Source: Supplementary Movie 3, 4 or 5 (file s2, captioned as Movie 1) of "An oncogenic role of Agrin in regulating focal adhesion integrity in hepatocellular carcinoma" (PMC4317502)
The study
The authors work with human hepatocellular carcinoma cells and ask what Agrin, a secreted and cell surface proteoglycan, does in them, by depleting it with shRNA or adding soluble protein.

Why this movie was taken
It is probably part of a comparison of focal adhesions in live MHCC-LM3 cells: control, Agrin-depleted, or Agrin-depleted given 10 µg/ml soluble Agrin for 1 day. The treatment in this file is unknown. Green is probably paxillin-GFP, a focal adhesion component; grey is the transmitted-light image. Cells were plated on fibronectin and filmed from 3 h after plating, one frame per minute; seven frames, printed clock 0 to about 6 min. Captions of Movies 3 and 5 say black arrows mark focal adhesions. Single panel; no scale bar.

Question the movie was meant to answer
What do the paxillin-GFP structures look like in these cells, and do their shape, size or position change over the minutes filmed?

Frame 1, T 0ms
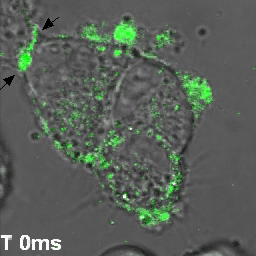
These are human liver carcinoma cells (MHCC-LM3) settling on fibronectin, here a tight cluster of probably three, touching a neighbour beside the arrows. Integrins grip fibronectin and recruit paxillin, a scaffold that brings in FAK, Src and vinculin and so links matrix to actin. In spreading cells, paxillin typically appears first as small dots under the advancing edge; under actomyosin tension some lengthen into streaks while others disassemble within minutes. Agrin, at the cell surface and in the matrix, could tune this cycle, which is what the comparison tests. The treatment is not stated, but the arrows fit the captions for control or soluble-Agrin cells rather than depletion alone; the order of the study's files makes soluble-Agrin rescue the likelier of the two.

About three hours after plating, the cells look compact, with smooth, arched borders and no broad, flat lamella. Probable paxillin-GFP is concentrated at the periphery, in large patches on knob-like bulges of the free edge and at the lower tip, plus an elongated band where the cluster meets its neighbour, marked by the arrows. Finer puncta fill the granular cytoplasm, outline the lower cell's border with the cells above, and largely spare the clear, probably nuclear, areas. Few signals form the slender streaks of mature focal adhesions; the big patches could be clustered adhesions, or paxillin-rich cytoplasm in thick protrusions or blebs. Fine fibres outside the lower cell are probably retraction fibres or filopodia, suggesting the edge is anchored there. One frame cannot show turnover.

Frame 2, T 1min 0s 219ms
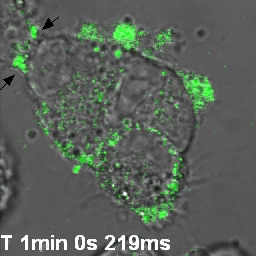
The paxillin at the arrowed contact between the cluster and its neighbour rearranges within one minute: the continuous band breaks into two separate patches. The upper patch stays near its arrow, the stretch between them largely loses signal, and the lower patch becomes ragged and sits slightly farther into the neighbour's side, with faint puncta nearby. Local adhesion disassembly could do this, since paxillin exchanges within seconds to minutes in other cells, although a fraction stays bound much longer (PMC6639384). However, the cell corner also looks rounder, so a shifting membrane fold or a small focus change could equally have split the band.

The lower cell starts to draw in toward the cells above: a granule in its cytoplasm and its paxillin-rich tip shift inward together by a few percent of its length while the rest of the cluster stays put. This is probably a gentle contraction of that one cell. The large paxillin-rich bulges on the upper free edge keep their places and general shapes, so remodelling is uneven around the cluster. A small bright patch now sits just outside the lower-left border, possibly a new bleb or protrusion, or a particle touching it. Neither patch at the arrows has become a slender, mature-looking streak.

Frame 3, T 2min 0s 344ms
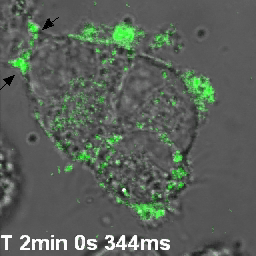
The lower cell keeps drawing in while the rest of the cluster stays in place, and paxillin is redistributed along several edges. A cytoplasmic granule is now about 7% of the cell's length nearer the cells above than at the start, and the tip patch has followed it inward. This is most simply a contraction of that cell; a tip patch firmly fixed to fibronectin would have stayed behind, so it is either sliding or lies partly in cytoplasm. On the same cell's right side, a fairly continuous row breaks into separate clumps, and the puncta along its upper border thin out at the top.

At the arrowed contact, the lower patch gathers into a dense wedge with a tip pointing away from the cluster, and the upper patch regains a short tail toward it. Last minute's loss of signal between them was therefore partly reversible, which weakens one-way disassembly and fits rapid paxillin exchange or a shifting membrane fold. The wedge could be an adhesion being pulled into shape by actomyosin tension, but it is still not a slender streak.

Along the upper free edge, paxillin forms a thin band at the base of the bulges, perhaps adhesions aligning with cortical actin. The small patch outside the lower-left border has moved outward and dimmed, so it is more likely a bleb, thin protrusion or loose particle than a substrate-fixed adhesion. The large bulges persist.

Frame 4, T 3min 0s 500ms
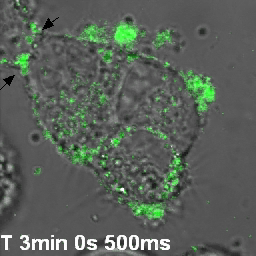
The cells keep reshuffling paxillin at their borders without building lasting streaks. At the arrowed contact, the upper patch shrinks into smaller, dimmer clumps, while the lower one loses most of its outward tip and becomes a compact block, with separate puncta farther along the neighbour's edge. A tension-elongated adhesion would be expected to keep its axis, so that reading of the wedge is weaker; paxillin exchange or a moving membrane fold fits better.

The lower cell holds its shortened shape: its granule and tip patch stay where they were a minute ago. On its right side the clumps rejoin into an almost continuous row, so that row broke and reformed while the cell stayed drawn in. Puncta refill the gap in its border with the cells above. Fine fibres around this cell are also clearer, so a focus shift may contribute.

The thin band beneath the upper bulges has lost about half its signal, so it was probably not a stable row of adhesions. The patch outside the lower-left border has gone; a fainter object now lies several times farther out, probably the same particle adrift or a second one, but not an adhesion. The large bulges persist.

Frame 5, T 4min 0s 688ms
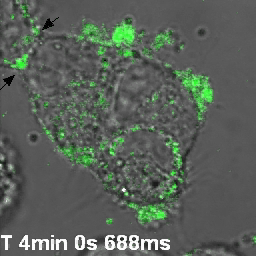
The cells keep moving paxillin around their margins, and still no patch matures into a streak. At the arrowed contact, the upper patch has faded to a small spot over two minutes, consistent with local disassembly or the membrane leaving focus. The lower patch shrinks and regains a tip pointing into the neighbour's side, so some tension along this axis remains possible, though its shape keeps changing.

In the lower cell, paxillin along the right side thins and extends up the border with its neighbour, separating from clumps nearer the tip. These border signals closely follow the clear, probably nuclear, area, so some may be paxillin in a thin rim of cytoplasm squeezed between nucleus and membrane rather than true adhesions.

A band reappears beneath the upper-left bulge, so its earlier loss was reversible. The large bulges and tip patch persist with small shape changes. The drifting fragment has left its former place; another lies below the cluster, but whether it is the same one is unclear.

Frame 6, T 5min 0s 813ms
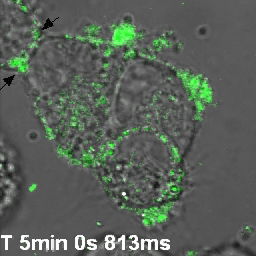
The lower cell re-extends: its granule and its tip patch move back outward by about 4% of the cell's length, recovering much of the earlier inward shift while the cells above stay still. The tip paxillin has thus travelled in and out with the cell end, which suits a flexible or sliding attachment, or paxillin in cytoplasm, better than a fixed adhesion. The patch shows two dense outer foci, possibly clustering adhesions, but still not streaks.

At the arrowed contact, the lower patch grows again and widens into the neighbour's side, and small clumps reappear down the boundary from the upper arrow. The fading seen there was therefore not lasting disassembly of the whole site; repeated recruitment or a membrane fold moving through focus fits better.

Along the upper-left free edge, the bulge loses about half its signal while the band at its base stays about as strong. The missing paxillin is not matched by a gain in the band, so the bulge may have moved partly out of focus or exchanged paxillin with the cytoplasm. The other large bulges hold their places.

In the lower cell, the arc of paxillin over the clear, probably nuclear, area is the most complete so far, along the border with its neighbours. That supports a thin cytoplasmic rim or cell contact over adhesions to fibronectin. A bright particle lies in the empty space away from the cluster, so loose fluorescent material is drifting in the medium.

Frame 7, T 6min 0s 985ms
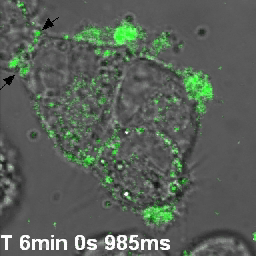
The cells end the movie still rearranging paxillin within lasting peripheral deposits rather than building streak-like adhesions. At the arrowed contact, the lower patch splits into two lobes, while small clumps still line the boundary up toward the upper arrow. Signal there has broken up and rejoined repeatedly and ends about 30% below its starting level, although the rest of the cluster has not dimmed. The site therefore persists with less paxillin in view and a changing internal arrangement, through molecular exchange, some net loss, or a contact fold leaving focus.

The upper-left bulge regains the signal it lost a minute ago and spreads toward its large neighbour, so that loss was brief. At the lower cell's tip, the two dense foci blend into a more compact patch, which slides sideways toward the cell's right margin while the cell body stays nearly as extended as before. The broken arc around its probable nucleus remains, still favouring a thin cytoplasmic rim or cell contact.

Over six minutes, then, these cells hold thick paxillin-rich clumps at their edges: the upper bulges stay in place, while the tip patch moves with its cell. In the study's other arrowed paxillin movie, probably the control, paxillin also sits in patches at protrusion tips and margins. In the one without arrows, probably Agrin-depleted, the largest clumps lie set back from a smooth border. The edge-bound pattern here fits Agrin-treated rescue, but one field per condition and uncertain file labels make this only suggestive.

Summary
Integrins bound to fibronectin recruit paxillin, which helps link them to actin; in other cells, tension lengthens some of these sites into streaks while others disassemble. Here, a compact cluster of probably three liver carcinoma cells keeps most of its brightest paxillin-GFP in peripheral clumps for six minutes. The two upper cells barely move, but the lower cell draws in by about 7% of its length from 0 to 2 min, stays short until 4 min, and largely re-extends by 5 min, probably a contraction and relaxation.

At 0 min, paxillin forms a band at the arrowed contact with a neighbour. It has split by 1 min; the lower patch is a wedge at 2 min, a block at 3 min, wider at 5 min and two-lobed at 6 min. The upper patch fades by 4 min, then small clumps return. The contact ends about 30% dimmer, although the rest of the cluster does not dim. The large deposits persist throughout; those on the upper free edge stay put, while the tip patch moves in and out with the lower cell and then slides sideways at 6 min. The upper-left bulge halves its signal at 5 min and regains it at 6 min. Paxillin outlines the lower cell's upper border from the start, with a gap at 2 min and its most complete arc at 5 min.

Rapid molecular exchange, moving membrane folds and focus shifts could each contribute; the movie cannot separate them.

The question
The movie answers the question partly. The paxillin-GFP structures are mostly broad clumps, patches and puncta, with occasional thin bands along the margin, rather than slender, mature-looking streaks. Their shape and size do change within minutes, most clearly at the arrows (0, 2, 3, 5 and 6 min). Their position is stable on the upper free edge but not at the lower tip (compare 0, 3 and 6 min).

Whether every clump is a focal adhesion remains unresolved, because thick cytoplasm or contact folds could look similar. One-minute sampling also cannot follow individual assembly and disassembly. The file is probably the soluble-Agrin rescue: it has the arrows described for control and rescue only, and the study's files appear shifted by one against their captions. The other arrowed paxillin movie, probably the control, also shows patches at protrusion tips and margins, whereas the one without arrows, probably Agrin-depleted, has its largest clumps set back from a smooth border. The edge-bound paxillin here therefore fits rescue, but one field per condition cannot establish it.

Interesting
1. The free-edge bulges keep abundant paxillin for about six minutes. In other cells, bleb retraction takes about 1–2 min (PMC4632591), so these may be stable protrusions or adhesion clusters; in ATP-treated osteoblasts paxillin also gathers in membrane protuberances (PMC3460167). Confidence is high in persistence, low in identity. TIRF with vinculin and actin markers, plus a volume-filling dye, would separate adhesion from thickness.

2. The lower cell's tip patch travels inward and back as the cell shortens and re-extends, so it is not simply fixed to fibronectin. It could be a sliding adhesion, or paxillin in cytoplasm carried by the cell end. Confidence is high in the movement, low in the cause. Traction-force imaging with a myosin inhibitor would test whether contraction pulls on an attached site.

3. Paxillin outlines the lower cell's border with its neighbours beside the probable nucleus throughout, most clearly at 5 min. This could be a thin cytoplasmic rim or recruitment to a cell contact. Confidence is moderate in location, low in cause. Confocal stacks with nuclear, membrane and E-cadherin markers would test this. The particles outside the cluster, from 1 min onward, are a weaker lead: similar fluorescent particles drift beside the cells in both companion paxillin movies, so debris in the medium is a simpler explanation than shedding.

